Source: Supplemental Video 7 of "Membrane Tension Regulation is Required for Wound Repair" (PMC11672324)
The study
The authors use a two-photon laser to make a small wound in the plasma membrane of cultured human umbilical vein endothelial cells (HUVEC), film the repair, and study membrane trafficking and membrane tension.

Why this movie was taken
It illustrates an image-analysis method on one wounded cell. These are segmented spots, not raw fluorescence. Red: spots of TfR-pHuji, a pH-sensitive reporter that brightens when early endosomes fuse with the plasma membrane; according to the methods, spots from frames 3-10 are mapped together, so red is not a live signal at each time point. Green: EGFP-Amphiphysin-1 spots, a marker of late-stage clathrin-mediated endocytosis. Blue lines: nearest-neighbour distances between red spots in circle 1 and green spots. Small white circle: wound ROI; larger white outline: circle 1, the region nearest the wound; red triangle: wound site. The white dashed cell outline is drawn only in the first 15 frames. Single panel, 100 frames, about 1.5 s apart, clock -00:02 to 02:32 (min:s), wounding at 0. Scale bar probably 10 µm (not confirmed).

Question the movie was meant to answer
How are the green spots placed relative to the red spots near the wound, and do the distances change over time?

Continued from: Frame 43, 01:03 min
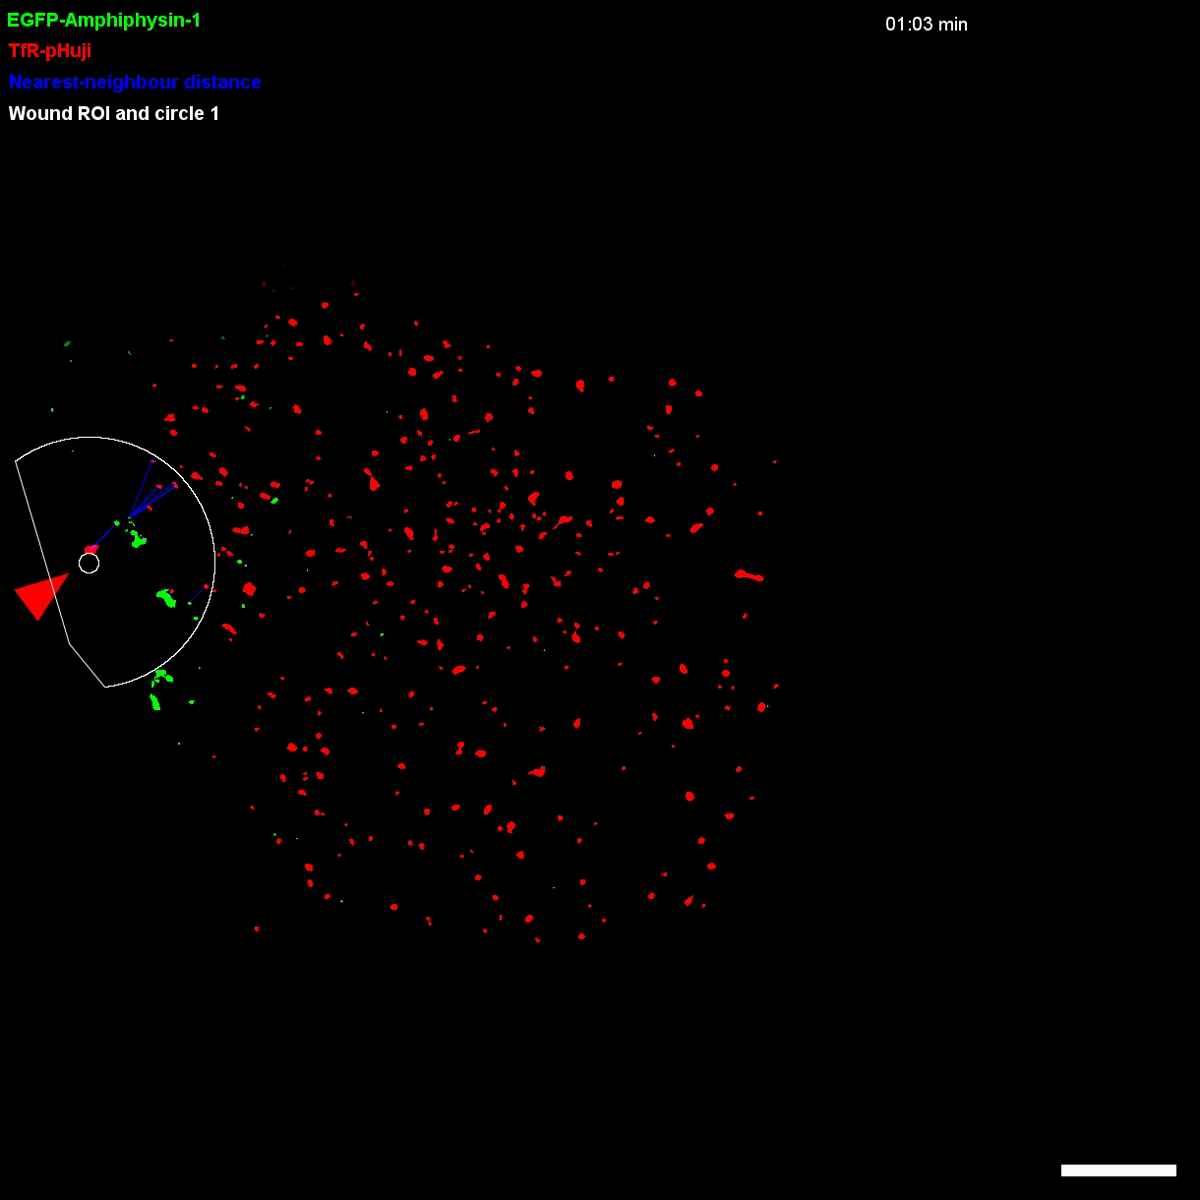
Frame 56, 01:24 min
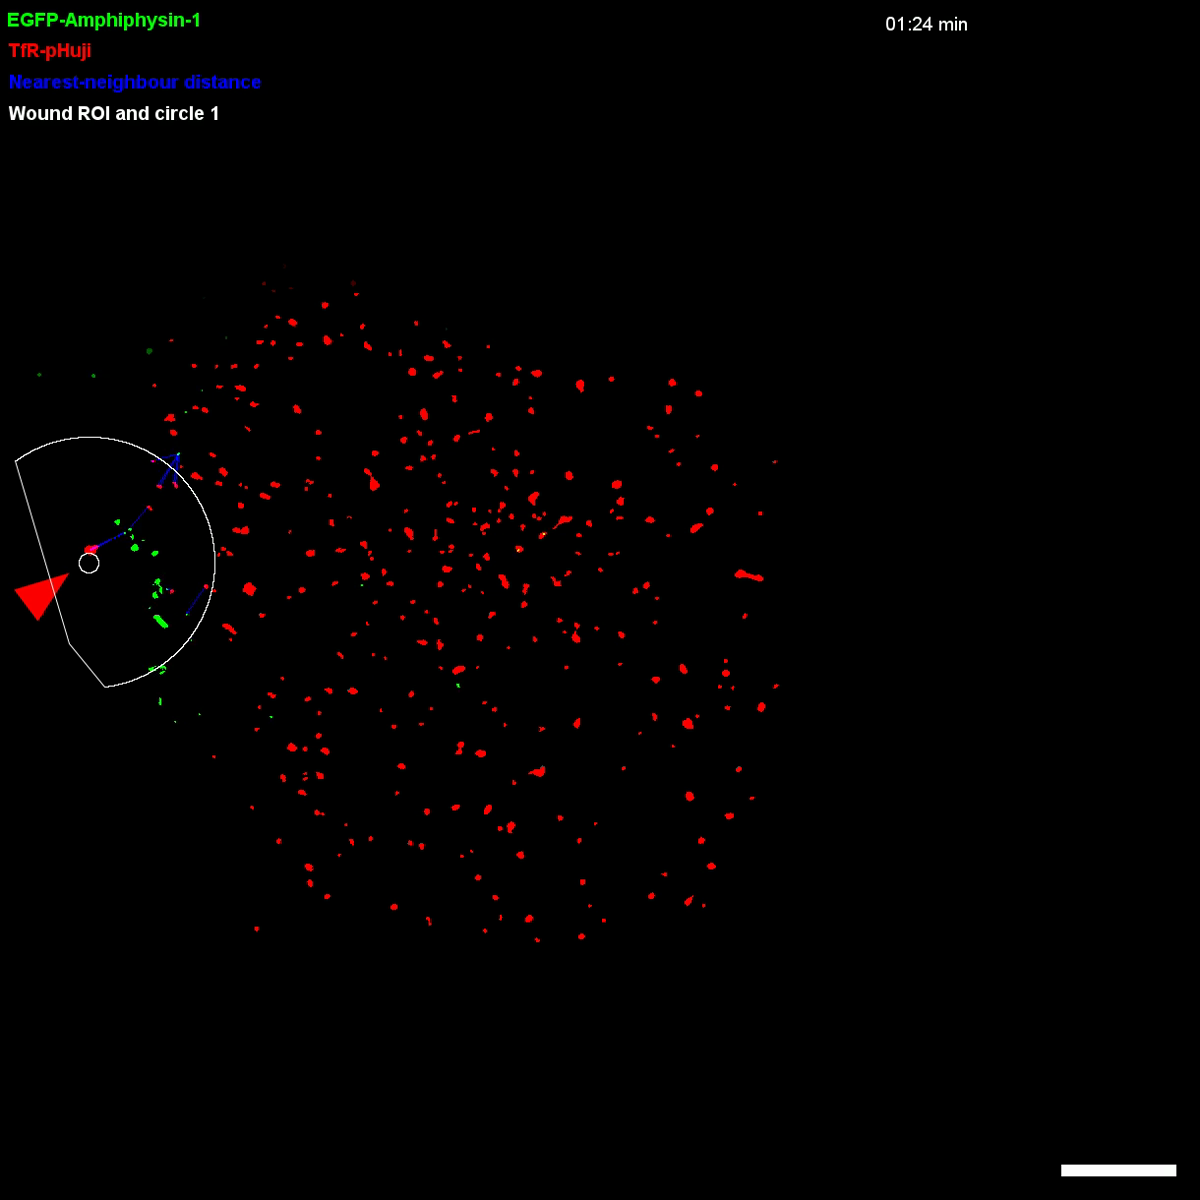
The wounded endothelial cell keeps late-stage endocytosis concentrated around the injury, but the response is contracting toward the wound and its large amphiphysin-1 assemblies have broken into smaller ones. Detected amphiphysin-1 inside circle 1 holds at about 3 µm², while that just outside falls from roughly 3 µm² near 63 s to about 1 µm² or less from 75 s. The three hotspots stayed prominent to about 73 seconds, shrank by 78 and only partly recovered, the flank one least. By 84 seconds, small sites form a broken arc about half a circle radius from the wound, with one now between the two inner hotspots. Separate pit necks finishing at different times, or coated tubules fragmenting, could produce this; reduced signal splitting at the detection threshold could too. An arc could also follow the cell margin: in the study's clathrin movie, amphiphysin-1 is enriched along a margin that draws back and then re-advances, but no outline is drawn here to test this.

Amphiphysin-1 also recurs from 67 seconds within a patch about 3 µm wide at circle 1's border. Several TfR-pHuji sites there now lie about 2-3 µm from a partner, down from as much as 5 µm, while the cluster beside the wound stays near 0.3 radii. Retrieval therefore probably extends closer to more past fusion sites, still mostly beside rather than on them. The deep cell body remains sparse.

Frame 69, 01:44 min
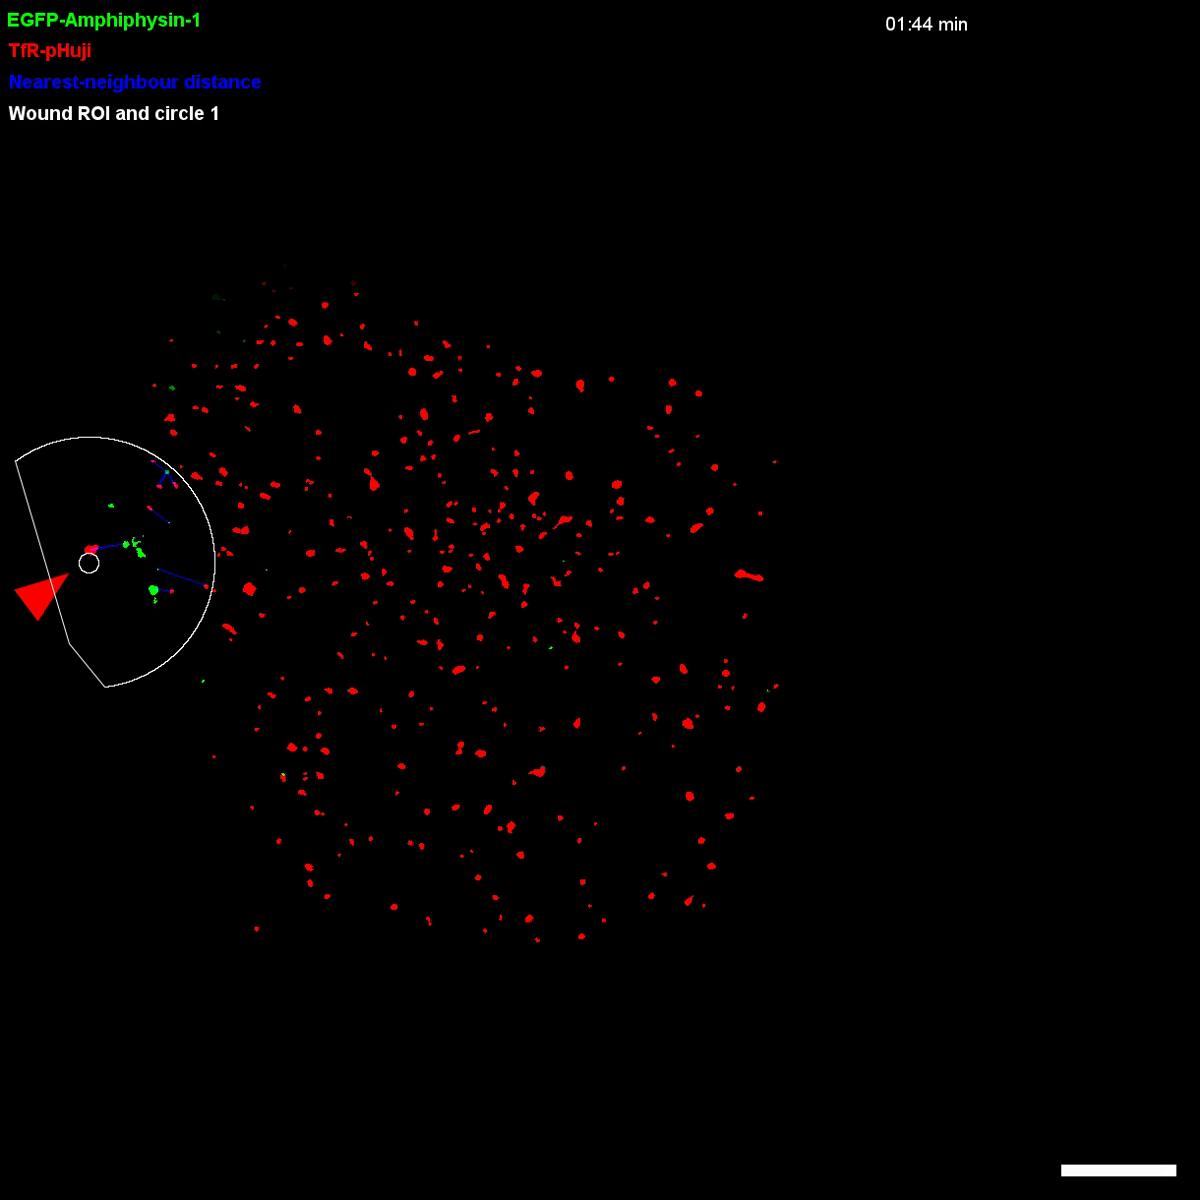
The wounded endothelial cell keeps retrieving membrane near the injury, but late-stage endocytosis is narrowing to two patches inside circle 1 and shrinking overall. The small amphiphysin-1 sites regrew into larger assemblies by 90 seconds, so the fragmentation was partly another cycle, yet detected area within about 1.8 radii of the wound then falls, from nearly 5 µm² at 88 seconds to about 2.5 µm². The flank hotspot was last prominent at 90 seconds, had faded by 93-95, flared once at 99 and was gone again by 104. The two remaining patches now lie about 0.3-0.6 radii from the wound, and the deep cell body is still sparse.

Lasting recruitment within nearly fixed patches fits pits forming repeatedly in a favourable membrane area, or tubules recoated with amphiphysin-1. Retreat from the flank may mean that the wound's calcium or tension signal is weakening with distance, but this is a guess; the single flare shows that the flank membrane had not lost the ability to respond.

The cluster beside the wound stays about 0.25-0.3 radii from its partner. I would soften my claim that retrieval extends to more fusion sites: amphiphysin-1 at circle 1's border comes and goes, so distances there swing between about 1.5 and 6 µm.

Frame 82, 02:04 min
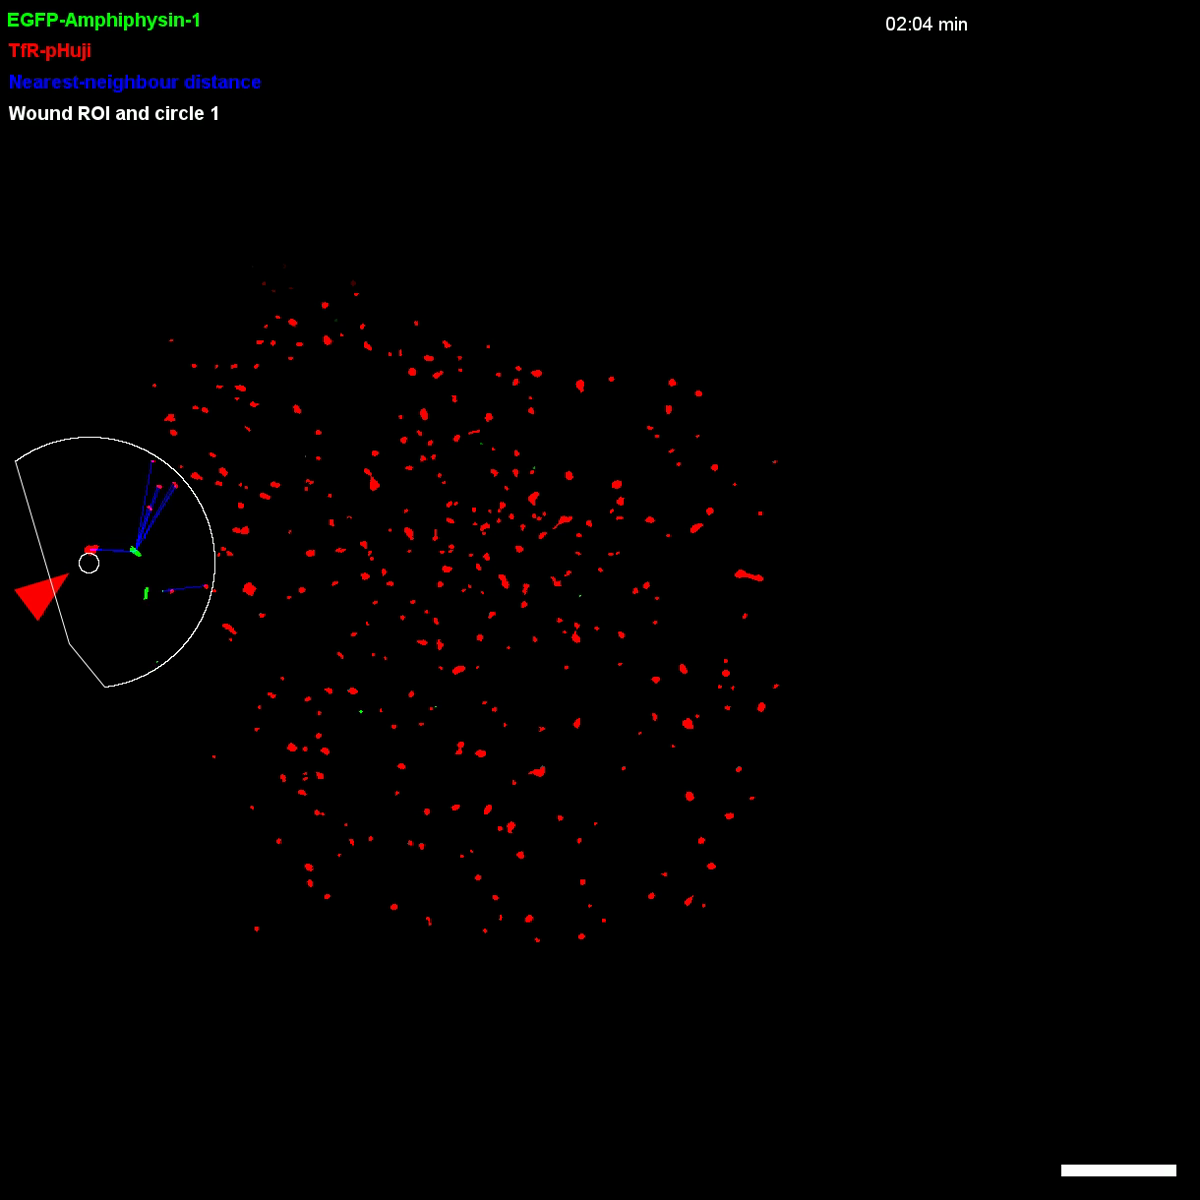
The wounded endothelial cell is still running late-stage endocytosis near the injury two minutes on, but its output is falling and comes in smaller, intermittent bursts: detected amphiphysin-1 in circle 1 drops from about 2 µm² near 104 seconds to well under 1 µm² at some moments and about 1 µm² now. Amphiphysin-1 briefly spread into a broken arc at 107 seconds, with an extra assembly about 0.7 radii from the wound that was gone by 113, so the narrowing to two patches that I described was not steady.

The two patches mostly fluctuate independently. One nearly emptied at 113 seconds while the other stayed large; by 121 the second had almost gone while sites clustered in and beside the first, and both are modest at 124. This favours local control, perhaps separate pit groups or tubules reaching scission at different times. But both collapsed together just before 121 seconds, and the first was back one frame later, so a shared focus or threshold shift could add to the flicker. The decline may reflect recovering tension and calcium, but that is a guess.

The cluster beside the wound usually keeps a partner within about 0.2-0.35 radii. Sites toward circle 1's border have lost their nearby partners, leaving gaps of about 4-8 µm.

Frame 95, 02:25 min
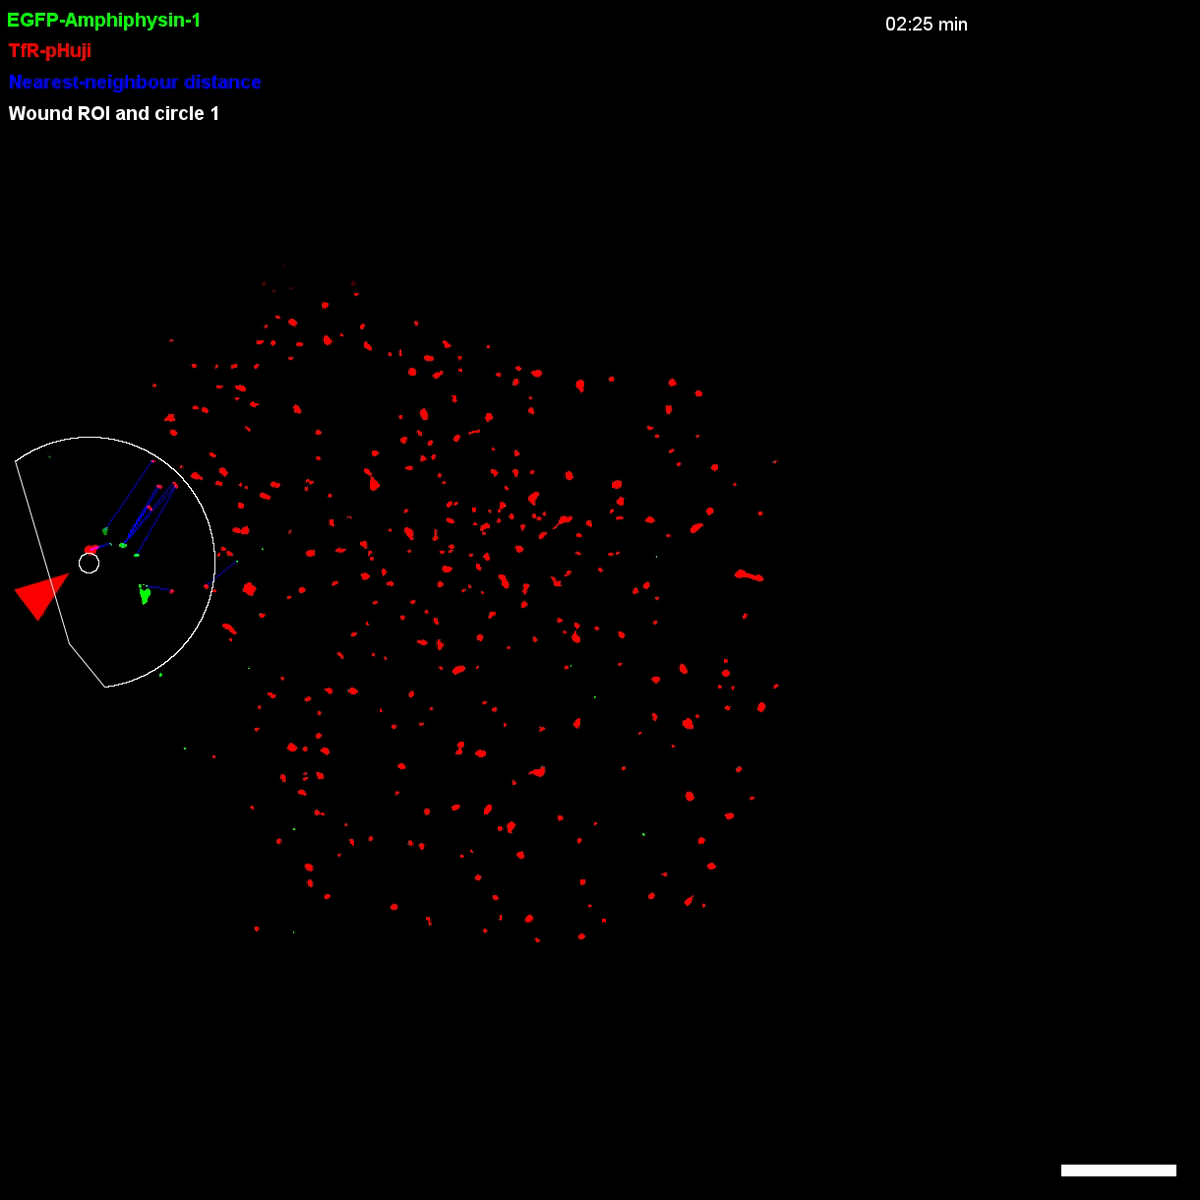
The wounded endothelial cell is still renewing late-stage endocytosis beside the injury, in bursts that do not regain their earlier extent. Both amphiphysin-1 patches nearly vanished by 127 seconds, but by 131 a large assembly had grown about 0.3 radii from the wound. It lies about 3 µm from the patch at 124 seconds but only about 1 µm closer to the wound, so recruitment has shifted along the wound-facing arc as well as slightly inward. A broken arc linked it to the second patch by 135 seconds. By 145 the inner assembly has shrunk to a dim spot, while the second patch has become large again. Detected amphiphysin-1 in circle 1 averages about 1.7 µm² from 131 seconds, above the trough near two minutes but below the roughly 3 µm² around one minute, which fits a waning response with regrowth.

The joint collapse again leaves room for a focus or threshold shift, but the later alternation still suits separate pit groups or tubules reaching scission at different times. Scission itself remains unseen.

Apart from a gap of about 0.55 radii at 127 seconds, the cluster beside the wound keeps a close partner, now about 0.16 radii away. Other TfR-pHuji sites remain about 2-7 µm from theirs, so retrieval probably follows proximity to the injury more than individual fusion sites.

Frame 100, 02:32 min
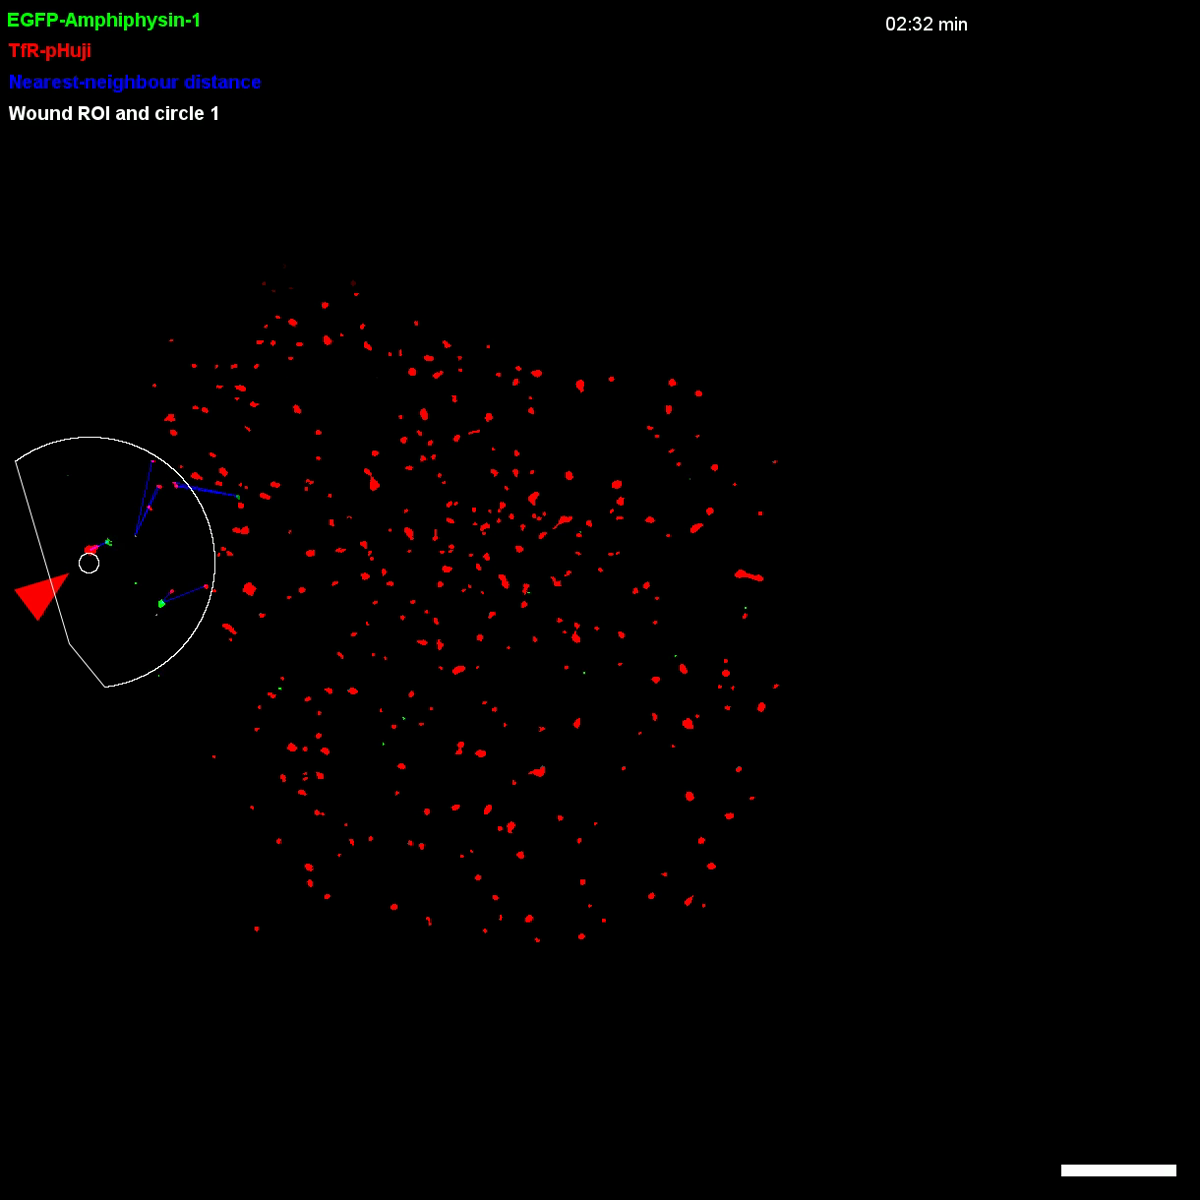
The wounded endothelial cell is still recruiting amphiphysin-1 to the same two patches as the movie ends, so its late-stage endocytic response is much weaker but not over: detected area in circle 1 averages about 1 µm² in these last seconds, against roughly 3 µm² around one minute. The second patch shrank by 148-149 seconds while the inner one regrew, again out of step. At 151 seconds circle 1 retained only a few small spots, yet by 152 modest assemblies were back in or beside both patches. That recovery is too fast for new coated pits to form, so existing pits or tubules probably regained amphiphysin-1 or recrossed the detection threshold.

At circle 1's border, a small site recurred in one place beside past fusion sites at 146, 149 and 151 seconds, then disappeared. TfR-pHuji sites away from the wound now lie about 1-7 µm from a partner, while the cluster beside it stays near 0.15 radii.

Overall, distances shortened mainly after about 30 seconds and durably only next to the injury. This fits delayed local membrane retrieval that contracts toward the wound and then wanes, but neither wound closure, tension nor a causal link to fusion is shown here.

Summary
The endothelial cell exchanges membrane by fusing transferrin receptor-carrying early endosomes with its surface and retrieving membrane through clathrin-coated pits, whose late necks bind amphiphysin-1. Before wounding (-00:02 and probably 00:00) and for about 30 s after it, the cell showed only sparse, short-lived amphiphysin-1 spots, with no sustained response near the injury. Assemblies then built up first on one flank and just outside circle 1 (34-36 s) and spread inward, filling circle 1 equally by 42-46 s. The response peaked at about 48-66 s in three main patches, then contracted toward the wound: the flank faded by 95 s apart from a brief flare at 99 s, and two patches inside circle 1 shrank and regrew until 02:32. Detected area there fell from about 3 to 1 µm². The deep cell body stayed sparse.

This fits delayed, local retrieval after endosomes add membrane. In HUVEC, calcium triggers early endosome fusion near a wound within about 10 s, and resealing usually takes under 30 s (PMC10161044), so the response here probably follows resealing. Lowered tension may help, but calcium, tension, scission and closure are not visible, and the TfR-pHuji map is pooled from frames 3-10.

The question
Partly answered. Near the wound, amphiphysin-1 sites mostly lie beside past fusion sites, not on them. Distances do change, but only because amphiphysin-1 changes; the fusion map is fixed. Early distances were long and erratic: the cluster beside the wound was about 0.7 circle radii from its partner at -00:02, 0.95 at 00:06 and 2.7 at 00:21. From 48 s it usually stayed within 0.35 radii (01:03), ending near 0.15 (02:32). Sites toward circle 1's border shortened less durably, varying from under 1 to about 12 µm late in the movie.

Compared with random positions equally far from the wound, the fusion sites were closer to amphiphysin-1 mainly at about 41-54 s (mean 1.3 against 2.1 µm); later the difference was not clear (3.8 against 4.4 µm after two minutes). That is a hint of coupling at the start, not proof: this is one cell with about eight neighbouring sites in circle 1, and much of the shortening follows from higher amphiphysin-1 density near the wound.

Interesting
1. Amphiphysin-1 assemblies 1-2 µm long regrow in nearly fixed patches (48 s to the end). They may be pit clusters or coated tubules; the study's own caption reports new clathrin alongside amphiphysin-1 near wounds, which favours pits. I am confident of the recurrence, not of its cause, since thresholding could exaggerate it. TIRF of clathrin and dynamin together, then correlative electron microscopy, would separate these.

2. Pooled TfR-pHuji sites span the cell body, yet lasting amphiphysin-1 gathers only near the wound. Fusion alone may not trigger retrieval; a local calcium or tension signal may be needed. Confidence is moderate, because wound-triggered fusion in HUVEC is itself local (PMC10161044), so many distant mapped spots may be basal fusion or not fusion at all. Pre-wound maps, calcium and tension reporters, and altered external calcium would test this.

3. The response lags by about 30 s, starts a circle radius or more from the wound and contracts inward. Pit maturation could set the lag. The contraction could reflect a shrinking signal, or a cell margin that retracts and then re-advances carrying its endocytic sites, as the amphiphysin-1-rich margin appears to do in another movie of the study. The order is clear in this cell; the explanations are guesses. Filming the cell margin with clathrin and amphiphysin-1 across many cells and wound sizes would test both.

